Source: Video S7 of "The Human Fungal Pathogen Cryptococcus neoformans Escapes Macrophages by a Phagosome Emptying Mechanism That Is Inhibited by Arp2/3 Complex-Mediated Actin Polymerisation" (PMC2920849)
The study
The authors infect cultured macrophages with antibody-opsonised cryptococci (yeast cells) and use live imaging to study the phagosomes holding the yeast, the host actin around them, and how yeast leave the host cell.

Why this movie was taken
It is part of testing fluorescent dextran as a probe of phagosomes. TRITC-dextran (70 kDa) was added with the yeast during the 2 h phagocytosis period, so that it could be taken up with them; cells were then washed and filmed. Left: phase contrast. Right: wide-field fluorescence of TRITC-dextran, shown in grey (bright = dextran). No drug treatment is mentioned. The macrophage line is not given in the caption; it is probably RAW cells expressing actin-GFP or J774 cells (both mouse), and the strain is probably ATCC90112, the paper's default. One frame every 120 s; 153 frames, so about 5 h if none were dropped. No clock or scale bar is printed.

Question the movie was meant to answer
Where is the dextran signal in infected macrophages, and how does it behave over time?

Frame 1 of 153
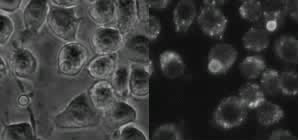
Macrophages take up antibody-coated cryptococci through Fc receptors, wrapping each yeast in plasma membrane that closes into a phagosome, which normally matures by fusing with endosomes and lysosomes. They also drink in medium, so the 70 kDa TRITC-dextran, too large to cross intact membrane, should mark compartments that received fluid during the 2 h uptake or later fused with ones that did. As long as a phagosome stays sealed, its dextran should stay with the yeast; permeabilisation or opening to the outside would let it escape. The movie tests how faithfully the probe reports this.

At the start, nearly all the macrophages carry dextran in small puncta around darker, probably nuclear, regions, as expected for endosomes and lysosomes loaded by fluid uptake. Two much larger round compartments are also labelled. One matches a yeast seen by phase contrast at the edge of the central macrophage; the other, brighter one lies beside a neighbouring cell and is probably also a phagosome. Both have a bright rim and dimmer centre, consistent with dextran surrounding a yeast body that excludes it. A free, yeast-like sphere between cells has no detectable dextran, which argues against the probe simply sticking to every cryptococcus. Both labelled compartments therefore appear to be retaining dextran, though one frame cannot show for how long.

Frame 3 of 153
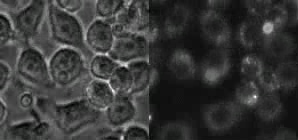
The macrophages stay motile while keeping dextran beside their yeasts. Over about four minutes the central cell shifts and spreads, a neighbour moves toward it and others lengthen into tapered shapes, probably through actin-driven protrusion and retraction. The central yeast travels with its host, and dextran remains concentrated at the same site, as expected for cargo held in a phagosome.

That phagosome looks dimmer and has lost its sharp rim, but this is weak evidence for leakage: endosomal puncta blur in most other cells at the same time, so a focus change is the likelier cause. Bleaching alone fits poorly, because the brightest phagosome and some puncta hold their signal while others fade.

The brightest compartment now lines up with a yeast-like sphere in phase contrast, strengthening its identification as a cryptococcal phagosome. The free yeast-like sphere remains outside the macrophages without detectable dextran.

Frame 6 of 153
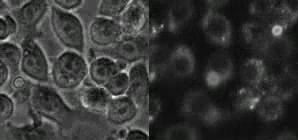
Both labelled phagosomes still hold their dextran after another six minutes, even as their hosts move. The central phagosome is again a compact disc with a brighter edge, which supports focus rather than leakage as the cause of its earlier blur. The brightest one has shifted with the ruffled, granular macrophage beside it, and its rim and dimmer centre are clear, as expected if dextran-loaded fluid surrounds a yeast.

The spread macrophage below the centre holds its position at first, then extends toward the free yeast while its rear narrows. A faint dextran patch near that rear probably marks endosomes trailing the cell body. Over the same last steps, the non-motile yeast is displaced; the advancing macrophage may have pushed it, or a thin lamella may have pulled it. It remains unlabelled, so contact with a macrophage is not enough to acquire detectable dextran.

Below the central cluster, puncta rearrange inside a ruffling cell, consistent with endosome transport.

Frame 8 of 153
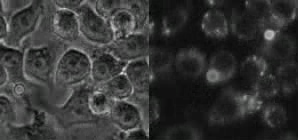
Both phagosomes keep their dextran while the macrophages around them rearrange. The central one blurs briefly, then shows a bright edge and dimmer centre again. That recovery fits a focus change, because dextran that had leaked out would be unlikely to return to the same shell. The brightest phagosome is displaced along with its rounded, ruffled host and keeps its rim.

The macrophage below the centre moves most. After its earlier extension toward the free yeast, it shifts nearly a cell width the opposite way in the last two-minute step, and its dim ring of dextran-loaded endosomes moves with it, so the whole cell body has relocated. What I called its trailing rear was therefore probably the side it then advanced from; its actin polarity either reversed or had not been settled. The free yeast remains outside and unlabelled.

An upper, elongated macrophage rounds up, and its puncta look sharper around the nucleus. Shortening may crowd its endosomes, or bring more of them into focus, without any new uptake.

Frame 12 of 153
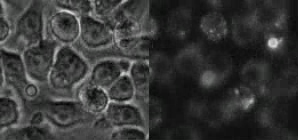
The central macrophage carries its cryptococcus as it changes shape, and dextran stays with the phagosome. Over these eight minutes the cell stretches toward its yeast-bearing end, then becomes more compact. The yeast is now clearer in phase contrast and coincides with the dextran disc, strengthening its identification as phagosomal cargo. The shell blurs in the last step, but so do puncta in flat neighbours, while the rounded upper macrophage and the brightest phagosome stay fairly sharp. That fits a focal plane sitting higher, in taller structures, better than leakage.

In the ruffled, granular macrophage below centre, which enlarges and shifts, scattered puncta give way to a persistent bright patch on one side. Endosomes probably cluster or fuse there, though cell thickening could also concentrate signal.

The spread cell beside it moves back toward its earlier position, so its last retreat was not lasting. An elongated macrophage extends to the free yeast, which is displaced in the final step, perhaps by a push, and remains unlabelled.

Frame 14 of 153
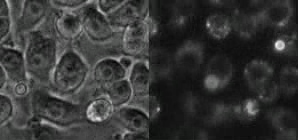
Both labelled phagosomes still retain dextran, and the central one now recovers its shell after staying blurred for another step. A ring of endosomal puncta sharpens at the same moment in the paired macrophages to its right, so the earlier blur again fits focus better than leakage. The brightest phagosome shifts with its host, which draws into a compact oval, and keeps a crisp rim.

The granular macrophage below centre rounds up within two minutes, becoming compact and refractile in phase contrast, so it is probably taller and less spread. Cortical contraction with loss of adhesion could explain this; early mitosis or injury cannot be excluded. Its dextran separates into several puncta, then gathers into a patch again, so the patch I called persistent is probably a shifting endosome cluster rather than one fused compartment. The upper rounded cell also contracts, crowding its puncta.

The free yeast moves toward the elongated macrophage that had reached it, which suggests pulling rather than the push I proposed. It remains unlabelled, and engulfment is not evident.

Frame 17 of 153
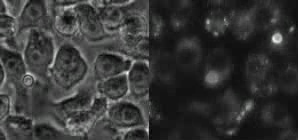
The granular macrophage below centre proves able to reverse its rounding. It stretches into a ruffled oval, becomes compact and refractile again two minutes later, then flattens and elongates by the last frame. Cycles of cortical contraction and actin-driven spreading would explain this, so the early mitosis or injury I left open now looks unlikely. Its dextran follows the cell's shape: puncta separate as it stretches, gather into a compact spot as it rounds, then string out along the elongated body. That supports a cluster of separate endosomes crowded by contraction rather than one fused compartment.

Both labelled phagosomes keep their dextran. The central one blurs, regains its shell and softens again, with no lasting loss.

The spread macrophage moves away from the free yeast, against the granular cell. In the last step the yeast shifts to the near end of the elongated macrophage, consistent with the pulling I suggested, but it remains unlabelled and engulfment is still not evident.

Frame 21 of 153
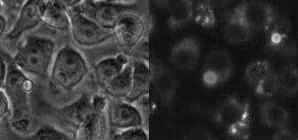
Both phagosomes remain dextran-filled through eight minutes of host remodelling. The yeast in the central macrophage is now distinct inside the cell outline and coincides with the labelled disc, so it has stayed internal. The host of the brightest phagosome rounds up, probably by cortical contraction, while the phagosome barely moves.

A small dextran punctum once clearly separate from that phagosome draws closer over successive steps and ends up touching it. This may be an endosome or lysosome docking, as in phagosome maturation; host rounding could also have brought them together, and fusion is not resolved.

In the lower of the paired macrophages, scattered puncta give way to a bright streak on one side, probably clustered endosomes. The granular cell's puncta repeatedly gather and separate.

The elongated macrophage extends past the free yeast, which jostles but stays at its side. The yeast is still unlabelled, so firm contact or recent uptake is possible, but engulfment is not shown.

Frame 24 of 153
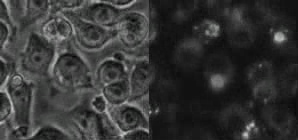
The elongated macrophage advances until the free yeast lies at its tip, but it does not clearly engulf it. Over six minutes the yeast moves from the cell's flank to its tip and looks less refractile, while dark cytoplasm extends up to and beside it. Its round outline stays distinct at the cell's end, and a focus shift dims other structures at the same time, so contact, or at most a shallow cup, fits better than a closed phagosome. The yeast still has no detectable dextran. That cannot settle the matter, because uptake after the probe was washed away would leave a yeast unlabelled unless its phagosome fused with dextran-loaded endosomes.

Both labelled phagosomes retain dextran. A yeast now shows clearly within the host of the brightest one and matches its signal, so that phagosome is internal, not merely beside the cell. Several puncta surround it, but the docking I suggested has not led to visible fusion.

A granular macrophage crawls in from above, then rounds up as its endosomes gather into a compact cluster. The lower granular cell rounds and stretches again, its puncta gathering and stringing out as before.

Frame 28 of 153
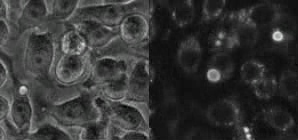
The free yeast remains outside the elongated macrophage: over these eight minutes it becomes brightly refractile again and sits just beyond the cell's tip. Close contact without engulfment suggests that the macrophage's hold on it is loose, or that its surface is engaging too few receptors. It remains unlabelled after nearly an hour.

Both phagosomes still hold dextran and regain crisp shells. Endosomal puncta in flat neighbours sharpen too, so refocusing explains this better than refilling. The central macrophage rounds up with its yeast still inside, so contraction of the host has not visibly breached the phagosome. The puncta around the brightest phagosome become hard to see; they may have fused, dispersed or left focus.

The upper granular macrophage moves down against the central one. Its ring of puncta separates into discrete spots, then is replaced by two larger spots and a diffuse patch, consistent with endosomes clustering or fusing, or lying out of focus. The lower granular cell's puncta string out again.

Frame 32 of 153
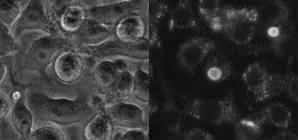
The central macrophage keeps its dextran-filled phagosome while its contents rearrange. Its yeast is distinct for the first four minutes, then hard to pick out as darker material appears in the middle of the rounded cell. The dextran disc stays in the same part of the cell with a crisp rim, so the yeast has probably been overlain or left phase focus, not been expelled. The brightest phagosome likewise shifts slightly with its host and shows no lasting loss.

The upper granular macrophage backs away from the central one and becomes smoother. Its two large dextran spots become several, then a patch that travels with it, which favours clustered endosomes over the fusion I offered. The lower granular cell rounds up again, and its chain of puncta condenses into a short streak.

The spread macrophage below centre widens and flattens behind a ruffled edge, probably through actin-driven protrusion, while its endosomes redistribute from a ring to both flanks.

The free yeast is displaced along with the elongated macrophage's tip, suggesting adhesion, but remains unlabelled with no clear engulfment.

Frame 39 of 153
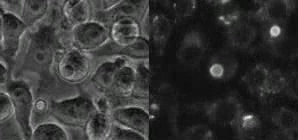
The central macrophage has kept its cryptococcus inside: the yeast becomes distinct again within two to four minutes and coincides with the unchanged dextran disc, so it had been overlain, not expelled. The cell stays rounded but spreads and folds a thin lamella along one flank, so its cortex is still active. The brightest phagosome also keeps its signal.

The flat macrophage beside it polarises internally. Its dextran ring becomes a diffuse cap on one side of the nucleus, where phase-dark cytoplasm also accumulates; endosomes are probably transported along microtubules toward the centrosome. Puncta fade in several other flat cells, probably through focus, since the phagosomes hold steady.

The free yeast holds at the elongated macrophage's tip for about six minutes, slips to its flank over the next four, then shifts back and forth as that cell extends past it. Any adhesion was therefore loose. It remains unlabelled.

In the lower granular cell, the streak bends into a crescent, then condenses into a patch, consistent with endosomes packed against one side.

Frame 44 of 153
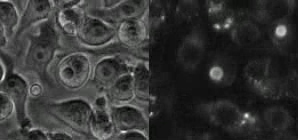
Both phagosomes remain sealed to dextran over these ten minutes, nearly 90 minutes into the movie. The central macrophage keeps its cryptococcus as its outline smooths and the dark material inside draws clear of the yeast. Both dextran discs blur together midway, then recover, again fitting focus. The brightest one moves with its host, which becomes less refractile and probably flatter.

The flat macrophage beside the central cell loses the one-sided dextran cap I described, and a faint ring returns around its nucleus. Its polarisation was therefore transient, or partly a focus effect.

The lower granular cell's dextran patch opens into an arc, then separate spots, supporting clustered endosomes. The upper granular macrophage spreads, then contracts, exposing a round body at its lower edge. This could be a bleb, vacuole or hidden yeast; nearby puncta form no shell around it.

The free yeast shifts along the elongated macrophage's flank, still unlabelled and outside.

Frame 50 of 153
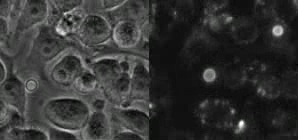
Two rounded macrophages probably divide, and the infected one passes its dextran-filled phagosome intact to one side. The central cell is still round after four minutes. A lobe then bulges from the flank away from the yeast, a cleft deepens within two more minutes, and two distinct bodies remain by the last frame. Cytokinesis by an actomyosin furrow fits that speed and the long rounding before it, so that rounding may have been mitotic and the dark material partly chromosomes. The lobes are unequal and no spindle is visible, so a large constricted bleb remains possible. The yeast stays in the larger lobe with its dextran shell and no signal spreads into the other, so violent cortical contraction has not breached the phagosome. The brightest phagosome is also unchanged.

The upper granular macrophage goes slightly earlier. Within one two-minute step its single refractile sphere becomes two smaller, similar spheres side by side, and soon a dextran spot lies with each. Both then ruffle into an overlapping mass. Equal splitting fits cytokinesis with shared endosomes better than a bleb or a hidden yeast.

The spread cell below centre withdraws its taper and becomes oval as its endosomes sharpen into a ring. The free yeast remains unlabelled.

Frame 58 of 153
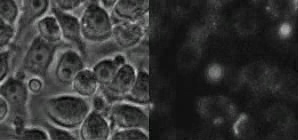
The smaller lobe of the central macrophage now behaves as a separate cell, which favours division over the constricted bleb. It stays distinct for 16 minutes, ruffles vigorously while spreading, then rounds into a larger granular body in the last step. The parent keeps its yeast and dextran, and no signal spreads into the probable daughter.

The upper granular macrophage's two lobes resolve into a rounded and a tapered cell, as expected after division, while its dextran patch disperses.

The host of the brightest phagosome may be dividing too. It has been round for about an hour and stays so for six minutes with a dark mass at its centre. Within the next four the mass moves off centre and a refractile, granular body bulges from its outer flank; both parts ruffle before the host ends flatter and less refractile. Cortical blebbing alone could look similar, and the field edge cuts off part of the view. Its phagosome shifts outward but stays filled. Both discs lose their rims only in the last step, when the puncta of the spread cell below also blur, so focus is likelier than leakage.

In the lower granular cell, the compact patch opens into a curved streak as the cell becomes teardrop-shaped. The free yeast jostles, still unlabelled.

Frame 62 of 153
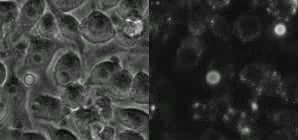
The spread macrophage below centre probably divides and shares its dextran-loaded endosomes between the two products. It is still one large oval after two minutes. By four minutes a boundary separates a left body from a rounder right one, and both then ruffle as separate cells. As focus returns, the former ring of puncta appears as two clusters, one with each body. Cytokinesis fits this speed and distribution, though no spindle or furrow is resolved and an overlapping neighbour remains possible.

The lower granular cell probably divides at the same time. Its curved streak breaks into two spots within two minutes as the cell stretches into a ruffled column, and by four minutes the spots lie toward opposite ends. That is how a cluster of endosomes would be partitioned, although stretching alone could also pull it apart.

Both phagosomes regain sharp rims after another brief blur, so the recent softening was not lasting leakage. A refractile, ruffled body moves from the outer flank over the host of the brightest phagosome, whose own outline stays faintly visible beneath. It may be the other product of that cell's possible division, or a neighbour. The central macrophage's probable daughter, round at first, slides down below its infected sister and loses its sharp outline. The free yeast remains unlabelled.

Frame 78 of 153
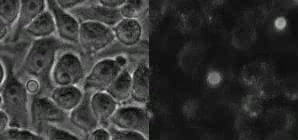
The phagosomes stay filled while their turbulent neighbours settle into smooth, spread cells. Within six minutes or so, the ruffled refractile mass parts from the rounder cell at the brightest phagosome, moves away and loses its refractility. The disc stays with the round cell, near its upper edge. This fits a division product of that host leaving its infected sister, or an overlying neighbour crawling off.

The infected central macrophage's probable daughter settles just below it as a smooth oval cell. It carries no detectable dextran puncta, so it received neither the phagosome nor many labelled endosomes, unless these are too dim to see. The two products of the spread cell differ: each keeps its own cluster of puncta, fading over about 16 minutes, which supports the earlier sharing of endosomes at division.

The lower granular column resolves into smooth-edged cells by about 22 minutes, supporting its probable division. Its coarse dextran spots give way to a ring of fine puncta in one of them, consistent with endosomes dispersing as cortical contraction ends.

Both discs blur, recover and soften again with other cells' puncta, fitting focus rather than leakage. The free yeast remains unlabelled.

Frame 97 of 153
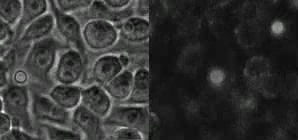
Both phagosomes still confine their dextran more than three hours into filming, while their hosts reshape much more slowly than before. The brightest one's host goes from round to oval over about 20 minutes, probably by respreading, and the yeast moves from its upper edge deeper along one side. A sharp yeast outline then appears where the dextran lies, confirming that the labelled cargo is still inside. The central disc regains its rim before softening in the last step along with other cells' puncta, so a lasting leak is not indicated.

The macrophage below the paired cells crawls against the smooth oval cell, carrying its dextran ring with it, so those endosomes stay with their host. The larger cell near the brightest phagosome withdraws its corners and rounds up in the last 12 minutes or so; this could be cortical contraction or entry into mitosis.

The free yeast is displaced about half a cell width within six minutes, probably pushed or dragged by neighbours, then stays nearly still and unlabelled.

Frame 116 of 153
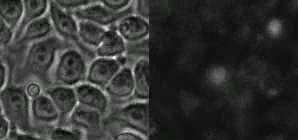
The large macrophage beside the brightest phagosome's host has probably divided, so its earlier rounding was likely mitotic rather than simple cortical contraction. It keeps shrinking into a compact, refractile sphere over about 20 minutes. A notch then appears, and within six minutes two bodies replace it: a smoother cell and a granular, ruffled one, which separates further and is a distinct compact cell 12 minutes later. Cytokinesis fits this sequence, though no spindle is resolved and a neighbour emerging from beneath remains possible. Faint puncta are too dim to show how its endosomes were shared.

Both phagosomes keep crisp dextran shells for most of these 38 minutes, blurring only at the end as other cells' puncta also fade, so focus again explains this better than leakage. The central yeast reappears in phase contrast where its dextran lies. From about 14 minutes in, its phagosome gains a faint dextran shoulder on one side, which outlasts the small puncta near its other flank. An endosome or lysosome docking or fusing there, an extension of the phagosome or a budding yeast could each produce it.

The free yeast shifts into a gap between macrophages, still unlabelled and apparently outside.

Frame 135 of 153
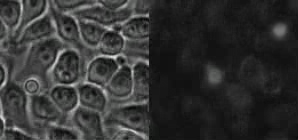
Both phagosomes still confine their dextran about four and a half hours into filming. Their shells sharpen within six minutes and soften again over the last 20 or so, in step with the puncta of the paired macrophages, so the blur at both ends fits focus rather than leakage. The central yeast shows clearly at one end of its host, where the dextran lies, and stays there as the cell draws into a narrower, more compact oval. The brightest phagosome travels outward with its elongating host.

The dextran shoulder on the central phagosome persists when the shell is sharp and broadens as the cell narrows, so it is a stable compartment rather than passing puncta. It points toward the interior of the host, and a small refractile granule appears beside the yeast on that side late in the interval. A docked or fused lysosome, an enlarged phagosome lumen and a new bud all remain possible.

The compact, granular product of the probable division loses its sharp edge, then becomes a smooth, rounded cell. Its continued separateness supports division, and its smoothing suggests cortical ruffling has subsided, although focus blurs the middle stage. The free yeast barely moves and remains unlabelled.

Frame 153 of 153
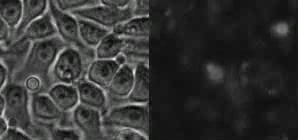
Both phagosomes still confine their dextran at about five hours, with no signal spreading through either host and no sign of the yeast being expelled. The shoulder on the central phagosome becomes a distinct lobe within about 20 minutes, not just in the last step, and its edge grows as bright as the main disc. In phase contrast a second small body lies beside the yeast on the same side. The yeast has probably budded within an expanding phagosome, or a second dextran-filled compartment has joined it; the image cannot separate these. A leak would dim the disc and spread signal into the host, and neither happens abruptly. The brightest phagosome ends with small flanking signals, perhaps similar compartments. Slow loss of dextran could still hide beneath focus changes and bleaching.

The rounded product of the probable division loses its outline in a burst of ruffling within 12 minutes, so the quiet cortex I inferred was temporary. It rounds again, then over the last 12 minutes flattens into an angular cell fitted against its neighbours, probably through renewed adhesion and actin-driven spreading. The free yeast remains outside and unlabelled, so the probe still marks internalised yeasts selectively.

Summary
Macrophages engulf antibody-coated cryptococci into membrane-bound phagosomes and drink in surrounding fluid. The 70 kDa dextran therefore marks compartments that took up fluid, or later fused with ones that did, and should stay there while their membranes hold. From the start, two yeast phagosomes and many endosomal or lysosomal puncta carried dextran. Both phagosomes kept it for about five hours, usually as a bright rim around a dimmer yeast, while their hosts crawled, rounded and spread. Repeated blurring recovered and usually matched blurring elsewhere, so focus explains it better than leakage. The central host rounded by about 54 min and probably divided at 90–98 min, leaving its filled phagosome on one side and a daughter without detectable dextran. Other macrophages probably divided too: an upper granular cell at about 90 min, the spread cell and probably the lower granular cell at about 116–118 min, and a large neighbour at about 214–216 min. At the spread cell's division its labelled endosomes were shared. From about 206 min the central phagosome gained a dextran shoulder that grew into a second lobe, probably as its yeast budded. A free yeast was repeatedly moved by macrophages but stayed outside and unlabelled. No yeast was seen leaving a host.

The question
The movie answers where the dextran is clearly, and how it behaves largely. Dextran lies around two internalised yeasts and in smaller host compartments, but not detectably on the free yeast. Frames 1, 14, 44 and 62 show this, with the central yeast and its signal well matched at 44. Neither phagosome loses its signal abruptly or releases it into the host, even through probable division (frames 44–50). The largest two-minute dips, about a fifth of the signal, recover as focus returns. Over the whole movie each disc dims by roughly a third, and the field as a whole by more than half; bleaching, focus change or slow leakage cannot be separated. The companion Video S8, which appears to show the same field later, supplies what this movie lacks. There the central phagosome falls to near background within one frame as yeast-like bodies emerge, while the other phagosome stays labelled. Retention here is therefore meaningful, although it rests on two phagosomes and one free yeast.

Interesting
1. The central macrophage probably divided with its phagosome intact (frames 44–50). In J774-type cells, yeasts held in one phagosome tend to pass to a single daughter, and expulsion is sometimes seen around division (PMC2535564). Here division passed the whole load to one cell without breaching the phagosome. I am fairly sure, as the daughter stayed separate, though no spindle was visible. Labelled chromatin and tubulin, with dextran filmed in three dimensions, would test it.

2. The free yeast escaped engulfment for five hours despite repeated contact. It may have lost or lacked antibody, or presented a capsule that hindered uptake. It was probably alive, since what appears to be the same yeast carries a bud in Video S8. I am fairly sure it stayed outside, but unsure why. Staining bound antibody and capsule, then re-adding antibody during filming, would separate these.

3. The central phagosome grew a second dextran-filled lobe (frames 105–153). Yeast budding inside a still-sealed phagosome would explain it, and Video S8 shows more than one yeast-like body leaving that host. Delivery by fusing lysosomes, or an extension of the phagosome, could add to it. Endosomal dextran faded more than phagosomal dextran over the same hours, which fits delivery but also recycling, dilution and bleaching. My confidence in budding is moderate. Confocal stacks with LAMP1 and yeast-wall labels, plus bleaching controls, would test this.

